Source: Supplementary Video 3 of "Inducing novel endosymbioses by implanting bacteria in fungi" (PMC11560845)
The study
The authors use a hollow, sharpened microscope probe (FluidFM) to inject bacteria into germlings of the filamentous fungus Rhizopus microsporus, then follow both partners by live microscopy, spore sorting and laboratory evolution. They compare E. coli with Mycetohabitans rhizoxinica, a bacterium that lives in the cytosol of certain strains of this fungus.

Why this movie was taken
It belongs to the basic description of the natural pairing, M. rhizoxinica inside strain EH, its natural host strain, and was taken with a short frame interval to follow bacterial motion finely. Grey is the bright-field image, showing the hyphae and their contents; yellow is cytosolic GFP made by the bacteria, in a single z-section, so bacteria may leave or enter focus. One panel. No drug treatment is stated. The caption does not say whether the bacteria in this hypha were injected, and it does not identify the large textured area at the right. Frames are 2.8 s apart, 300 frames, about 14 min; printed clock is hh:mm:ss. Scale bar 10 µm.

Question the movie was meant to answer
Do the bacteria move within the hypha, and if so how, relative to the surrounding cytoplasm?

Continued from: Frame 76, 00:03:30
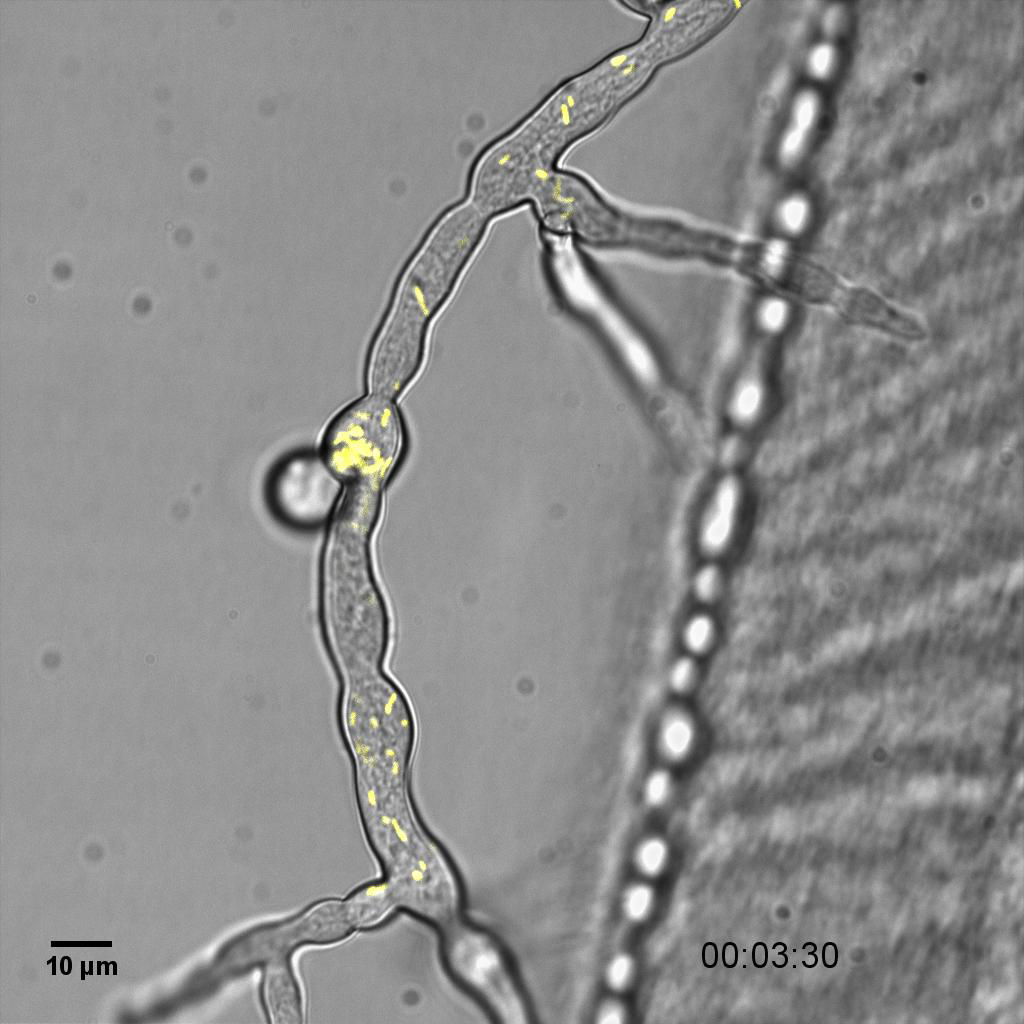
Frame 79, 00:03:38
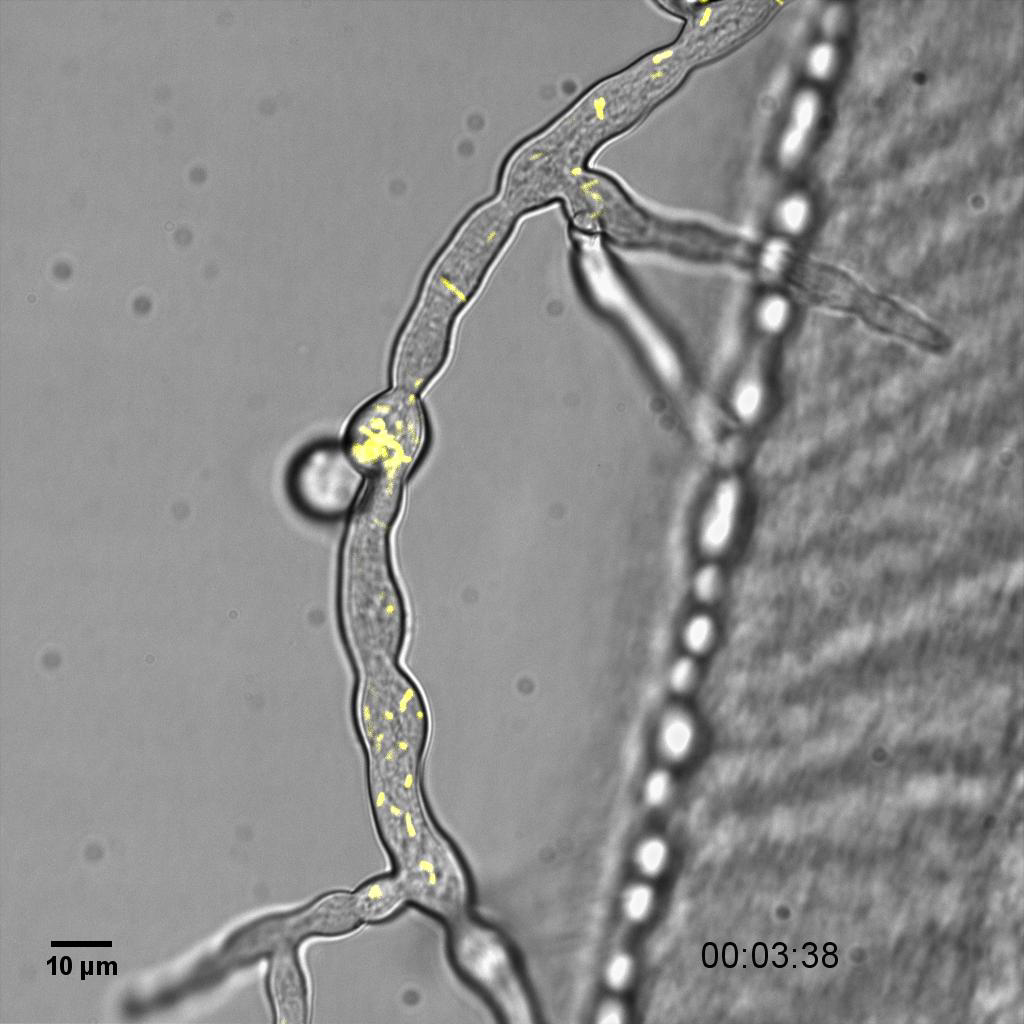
Most *M. rhizoxinica* hold their places in the cytoplasm while a few turn or make short moves. Granules hold theirs too, so no stream is running. The host is still being carried sideways (about 6 µm at the side branch, 2 µm at the lower fork).

The long rod stays oblique until 03:35, then turns about 30° in one step and lies across the hypha, shifting roughly 1–2 µm away from the swelling. The small rod ahead barely moves, so the force was local. One end stays close to the fixed darker patch while the other swings outward, as if the rod were pivoting on an obstacle under a local pull. A fungal motor attached near one pole could do this; a collision with a moving organelle is possible, though none is visible. At about 5 µm, it may be two cells awaiting separation.

In the swelling, one rod creeps about 2 µm toward the upper neck while the cluster stays. At the lower fork, the rod at the narrow branch's mouth shifts 1–2 µm back into the branch, another small reversal. A rod midway down the trunk brightens in place, probably by entering focus.

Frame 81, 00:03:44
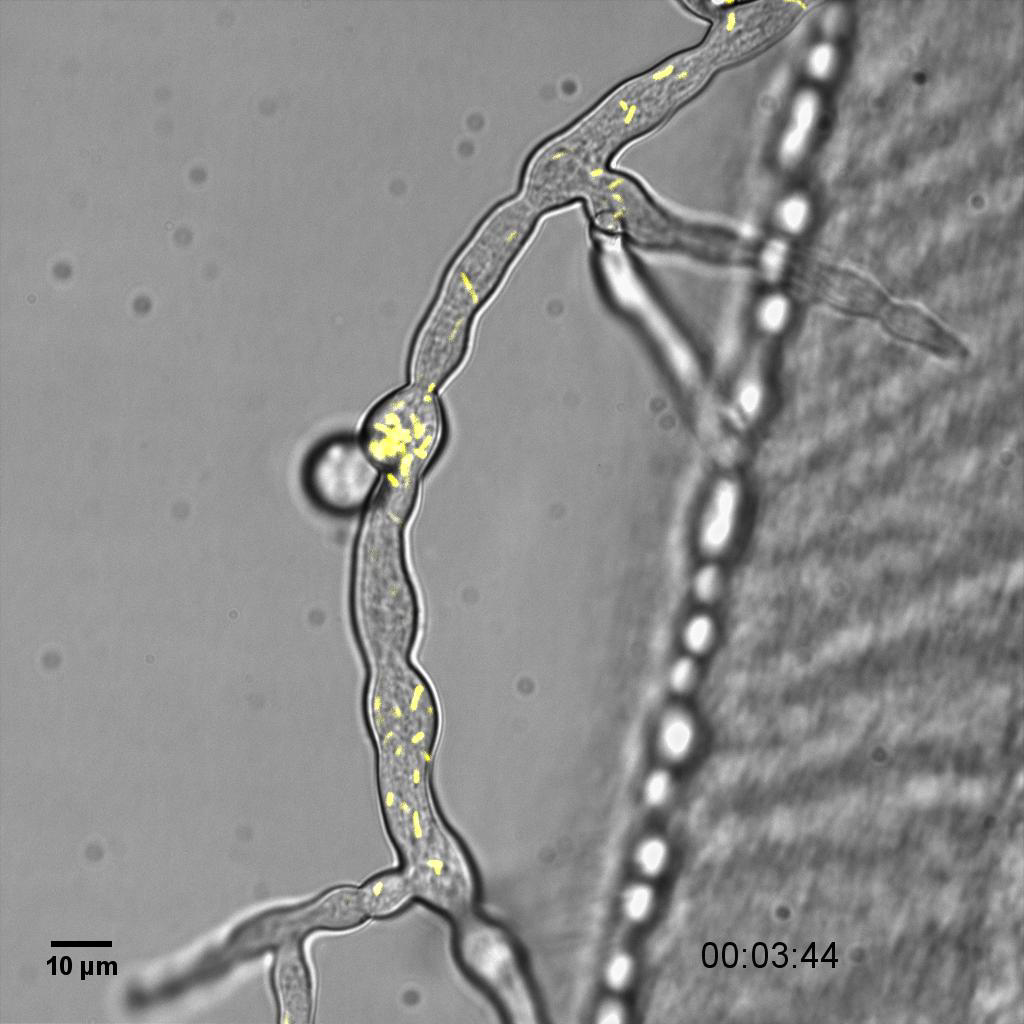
Single *M. rhizoxinica* rock to and fro in still cytoplasm, without sustained transport along the hypha. Against the wall, the long rod turns toward the tube axis and shifts about 1.5 µm away from the swelling by 03:41, then by 03:44 turns partly back and returns about as far. The rod at the narrow branch's mouth likewise goes 1–2 µm in and partly back. The trunk granules do not rock with them, so pressure pulses are an unlikely cause; brief opposing pulls by fungal motors, or a tether to the darker patch, fit better. The host is still being displaced (about 4 µm at the side branch, 1–2 µm at the lower fork).

A rod spans the upper neck only at 03:41, and a faint one lies beyond it, closer to the long rod, at 03:44. If it is the same cell, it moved about 7 µm at 2–3 µm/s, a speed that the motionless granules rule out for flow; entry into focus is equally plausible.

The swelling's cluster loosens, with separate rods clearer at its lower exit, yet most remain. Branch-base rods keep their places, and the midway trunk rod fades again, supporting a focus change.

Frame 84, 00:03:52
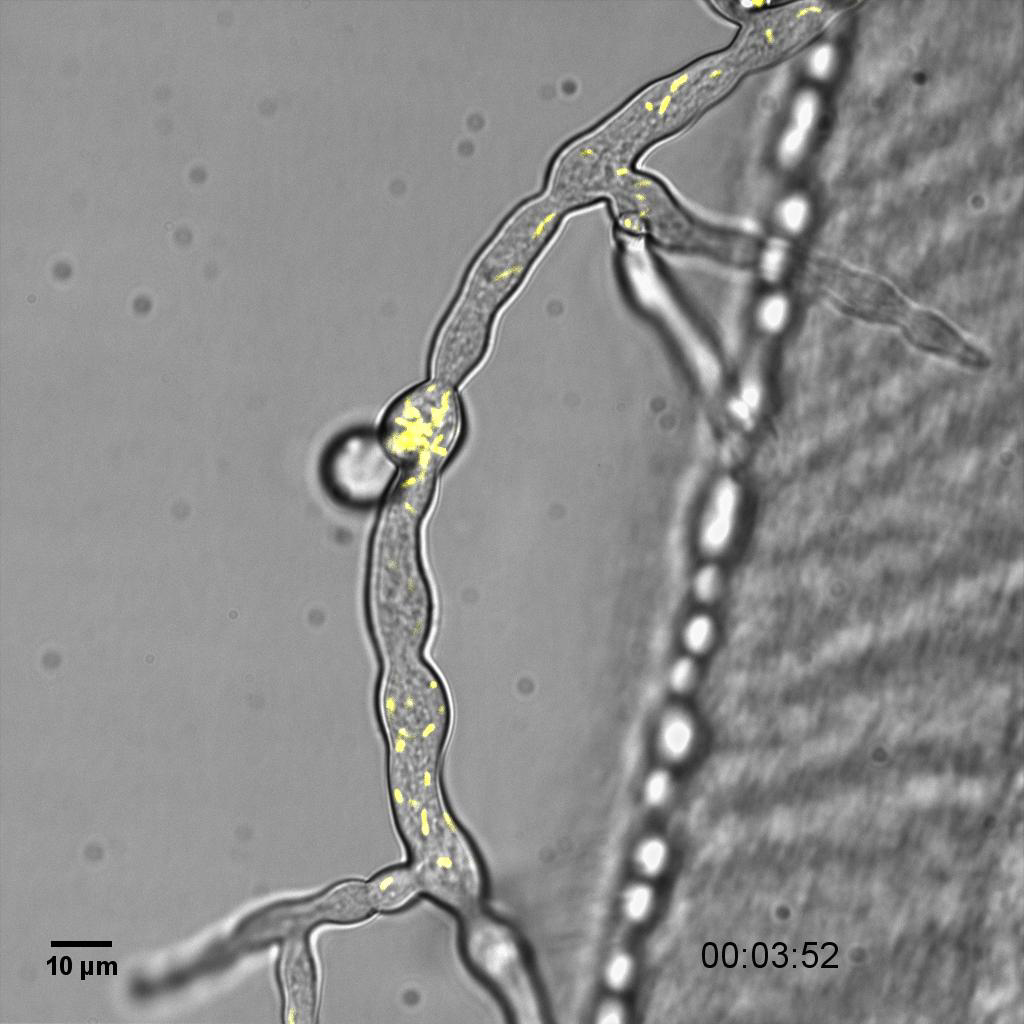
A fast run carries one *M. rhizoxinica* along the trunk away from the swelling while other bacteria and the granules stay put. After correcting for the host's displacement (about 4–5 µm at the side branch, under 2 µm at the lower fork), the faint trailing rod reaches the long rod by 03:46, about 7 µm in one step, and the two overlap, crossing. By 03:49 they separate. The long rod stays near its old level, dimmer, while the other covers about 6 µm more by 03:52, to lie just short of the side-branch junction.

Most simply, the trailing rod overtook, covering nearly 20 µm in 8 s at an even 2.4 µm/s; an exchange of identities is possible. Even speed past a resting neighbour, in cytoplasm whose granules do not shift, is the behaviour of cargo on a track more than of a cell carried by flow. Motors are not visible here, so dynein or kinesin remains an inference.

The run is not shared: rods at the branch base barely move, those beyond the junction show only short, mixed shifts, and upper-neck rods withdraw 1–2 µm into the swelling. The swelling's cluster persists.

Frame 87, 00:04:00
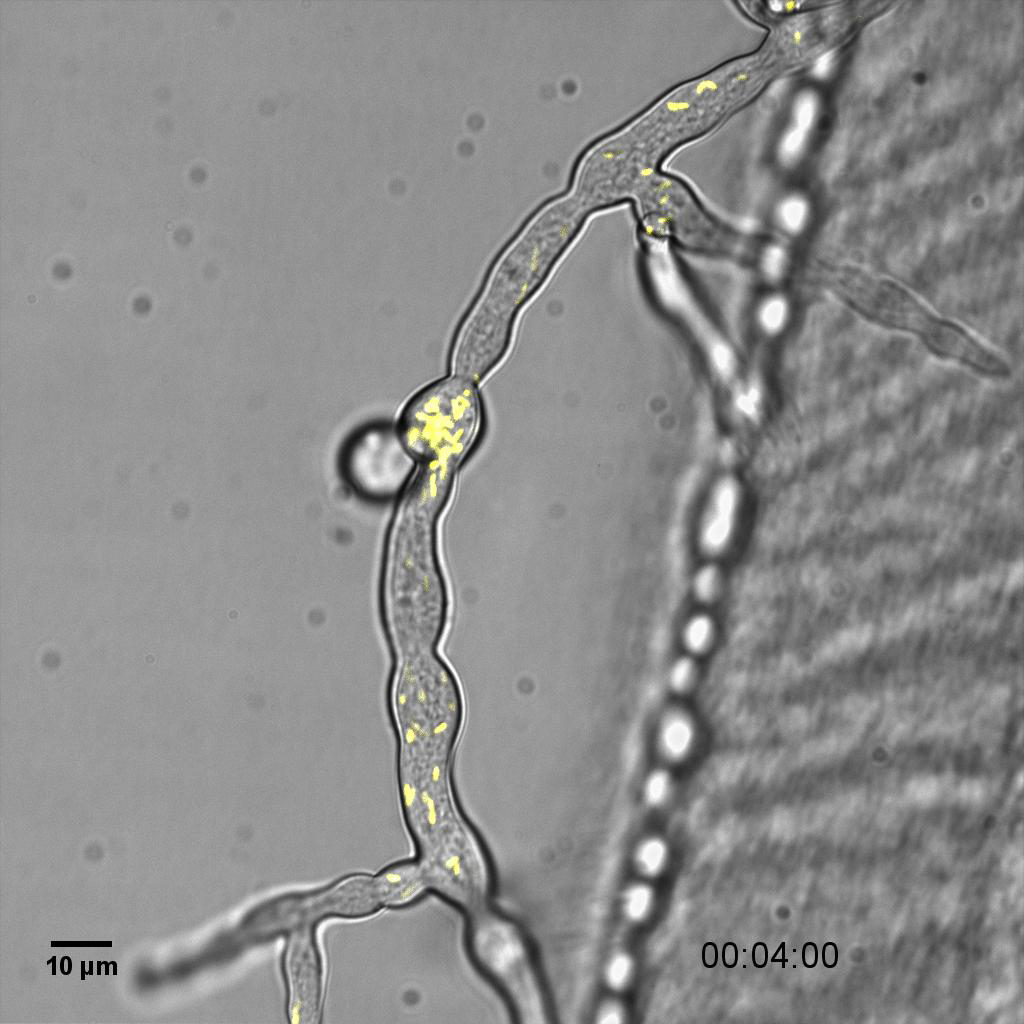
The outward run in the trunk reverses, with a bacterium drawn back toward the swelling. Corrected for the host's displacement (about 4 µm at the side branch, 1–2 µm at the lower fork), the leading rod withdraws about 3–4 µm by 03:55, another 5 µm by 03:57, level with the trailing rod, and by 04:00 faint signal lies about 5 µm closer still. If this is one cell, it retreated some 14 µm in 8 s, about 1.7 µm/s, nearly as fast as it went out. The trailing rod dims in place, so swapped identities remain possible. The granules show no outward surge before and no backflow now, so a pressure-driven pulse does not explain the reversal. Cargo carrying opposed motors can turn round like this: purified dynein and kinesin-3 on one vesicle give runs, pauses and reversals (PMC10662051).

The return is not shared: a small rod edges 1–2 µm the opposite way into the upper neck, and branch-base rods hold still. In the lower neck a rod draws about 2–3 µm back toward the swelling, whose cluster persists. Beyond the junction, rods mainly turn, and lower-trunk cells mostly reorient.

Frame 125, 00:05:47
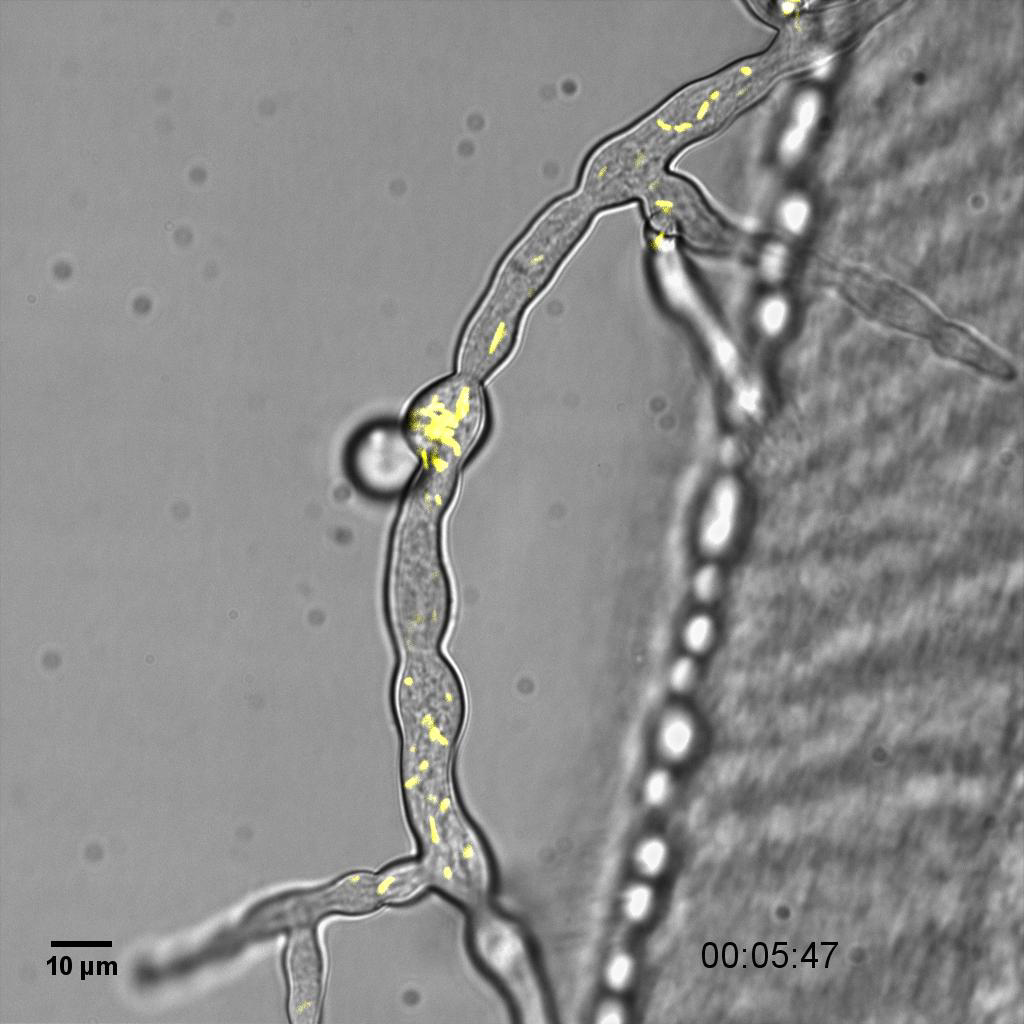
The hypha keeps exchanging *M. rhizoxinica* locally, with no lasting one-way transport over nearly two minutes. A rod repeatedly occupies the upper neck until 04:37. Around 05:08–05:10 a long rod comes down the trunk toward the swelling and stops about 6 µm above it; by 05:30 it lies 1–2 µm nearer, and by 05:47 some 3–4 µm farther out again. Meanwhile a small rod leaves midway along the trunk at 05:22 and runs about 9 µm outward to the junction by 05:30, roughly 1.1 µm/s. Granules between them keep their places within a fraction of a micrometre, so reversing motors suit these moves better than rocking cytoplasm.

The darker patch in the trunk keeps its place against the wall and is probably anchored. Rods extend into the lower neck and draw back while most of the cluster stays, so retention in the swelling is leaky. At the lower fork, two rods now lie in the narrow branch, one about 6 µm in. Branch-base rods rearrange but remain.

Just after 04:00 the host stops, only 1–1.5 µm farther on, after having been carried one way by some 45 µm at the side branch; it does not swing back. The side-branch tip shows no growth beyond this shift.

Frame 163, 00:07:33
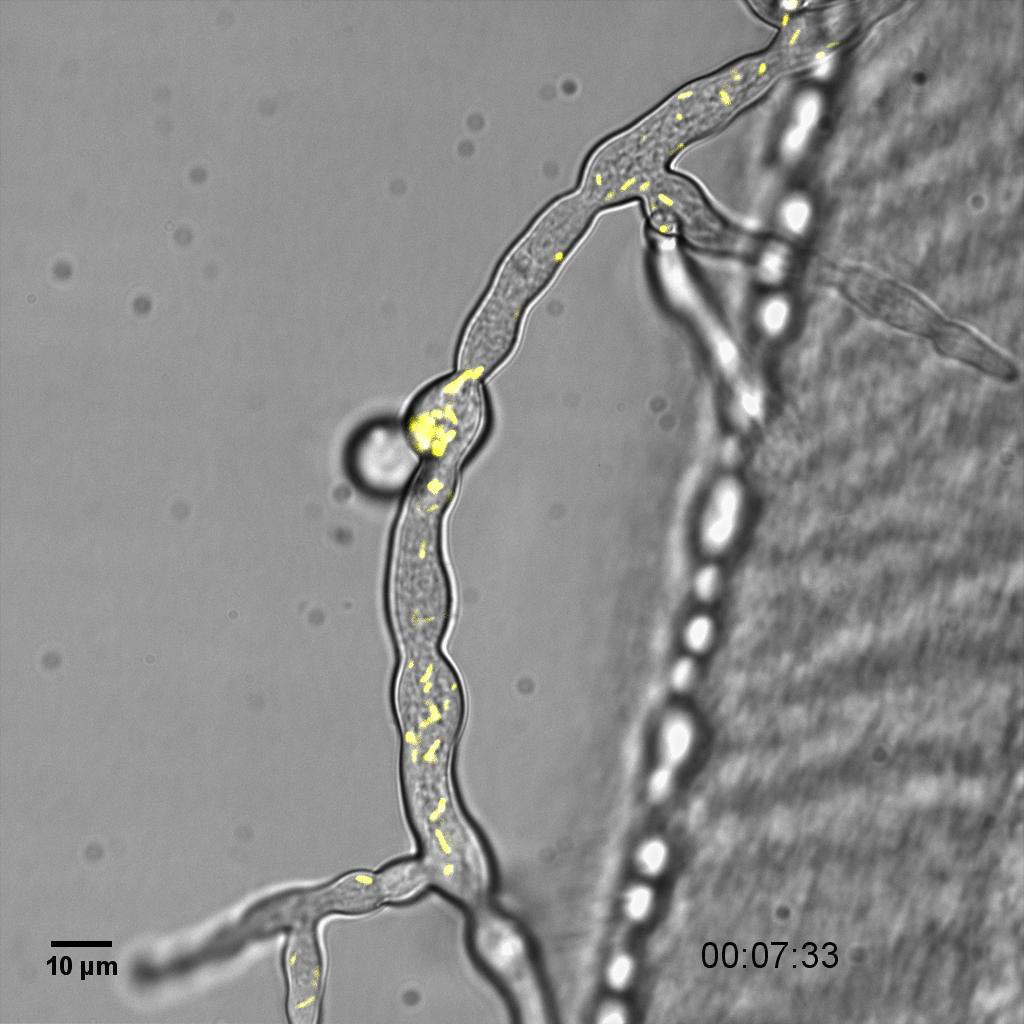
With its host now still, *M. rhizoxinica* still shuttles along the hypha, so its movement does not depend on the hypha being swept sideways. Two rods even move in opposite directions past the same stretch of trunk. One holds its level beside the darker patch until about 06:48, then runs some 9 µm toward the swelling by 06:59. At 06:57–07:03 another goes about 8 µm outward past it, both near 1 µm/s or faster. A further rod goes outward about 12 µm between 07:19 and 07:28. The granules between them do not stream either way, so no single flow can be responsible; traffic on cytoskeletal tracks would give this pattern.

The long rod above the swelling returns to the upper neck by 06:23. Rods then occupy this constriction through much of the interval to 07:33, perhaps lodged or packed there. Below the swelling, rods gather at the exit from 06:23 and signal extends to about 14 µm by 07:33. This suits slow leakage from the cluster, although entry into focus could contribute. The curved group in the upper hypha disperses, and three rods appear in the secondary branch beyond the lower fork, where one was faintly visible. The side-branch tip has not extended, so its growth is unlikely to drive these movements.

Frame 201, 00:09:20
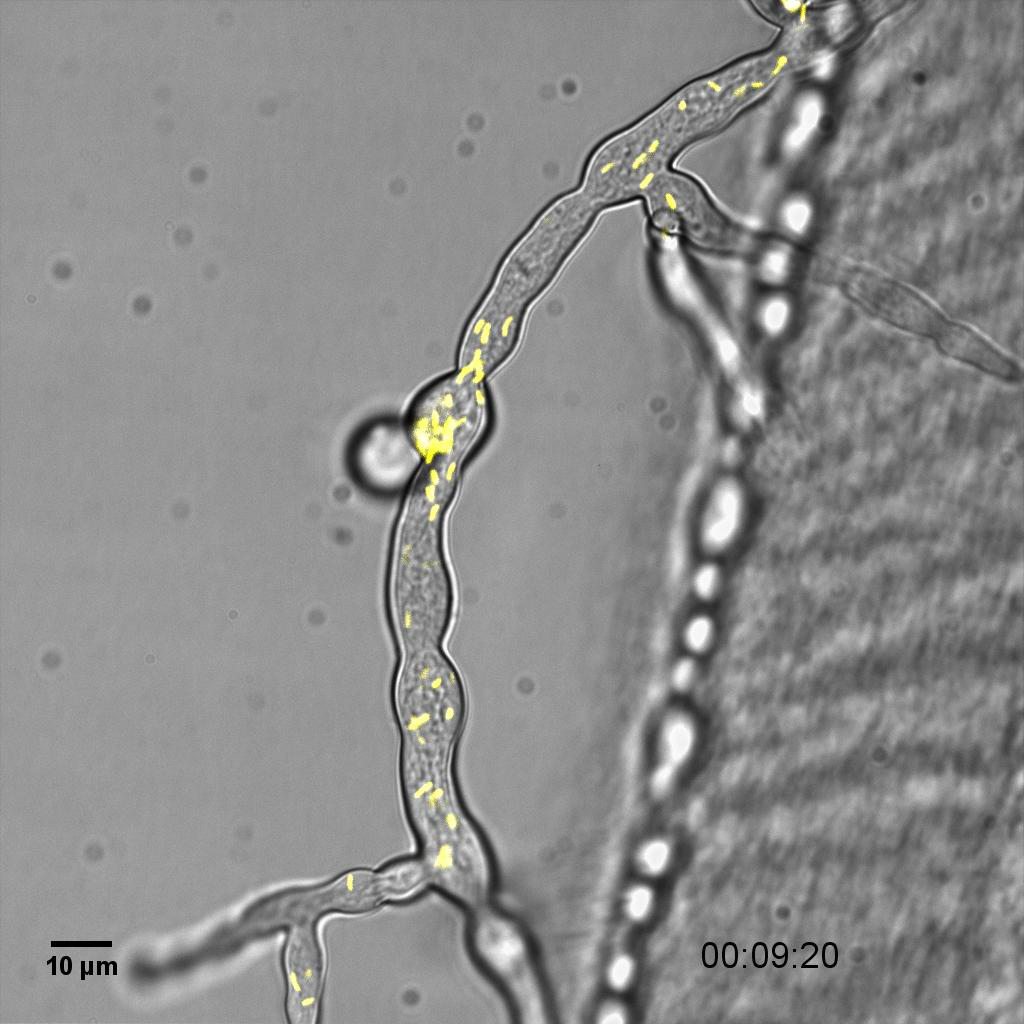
Bacteria leave the swelling and come back to it along the same trunk, through cytoplasm that does not flow. The upper neck clears by 08:09, with two rods about 5–9 µm beyond it, and is occupied again at 08:26 and 08:43, so rods are held there only briefly. Over 08:10–08:21 another rod runs the opposite way, from about 29 to 18 µm beyond the neck, near 1 µm/s, and may continue farther in. By 09:03 rods are strung along the trunk to about 19 µm from the neck, and one reaches roughly 24 µm before signal falls back. By 09:20 the farthest clear ones are about 8–11 µm away, grouped side by side.

Rods also line up along the tube at the lower exit by 09:20. One flow straight through the swelling would not push bacteria out at both ends, and granules on both sides move less than about 0.5 µm over tens of seconds. Motor transport in both directions, fed by dispersal from a crowded store, is likelier. Most of the cluster remains.

Branch-base rods mainly turn. The distal side branch shows neither GFP-marked bacteria nor growth.

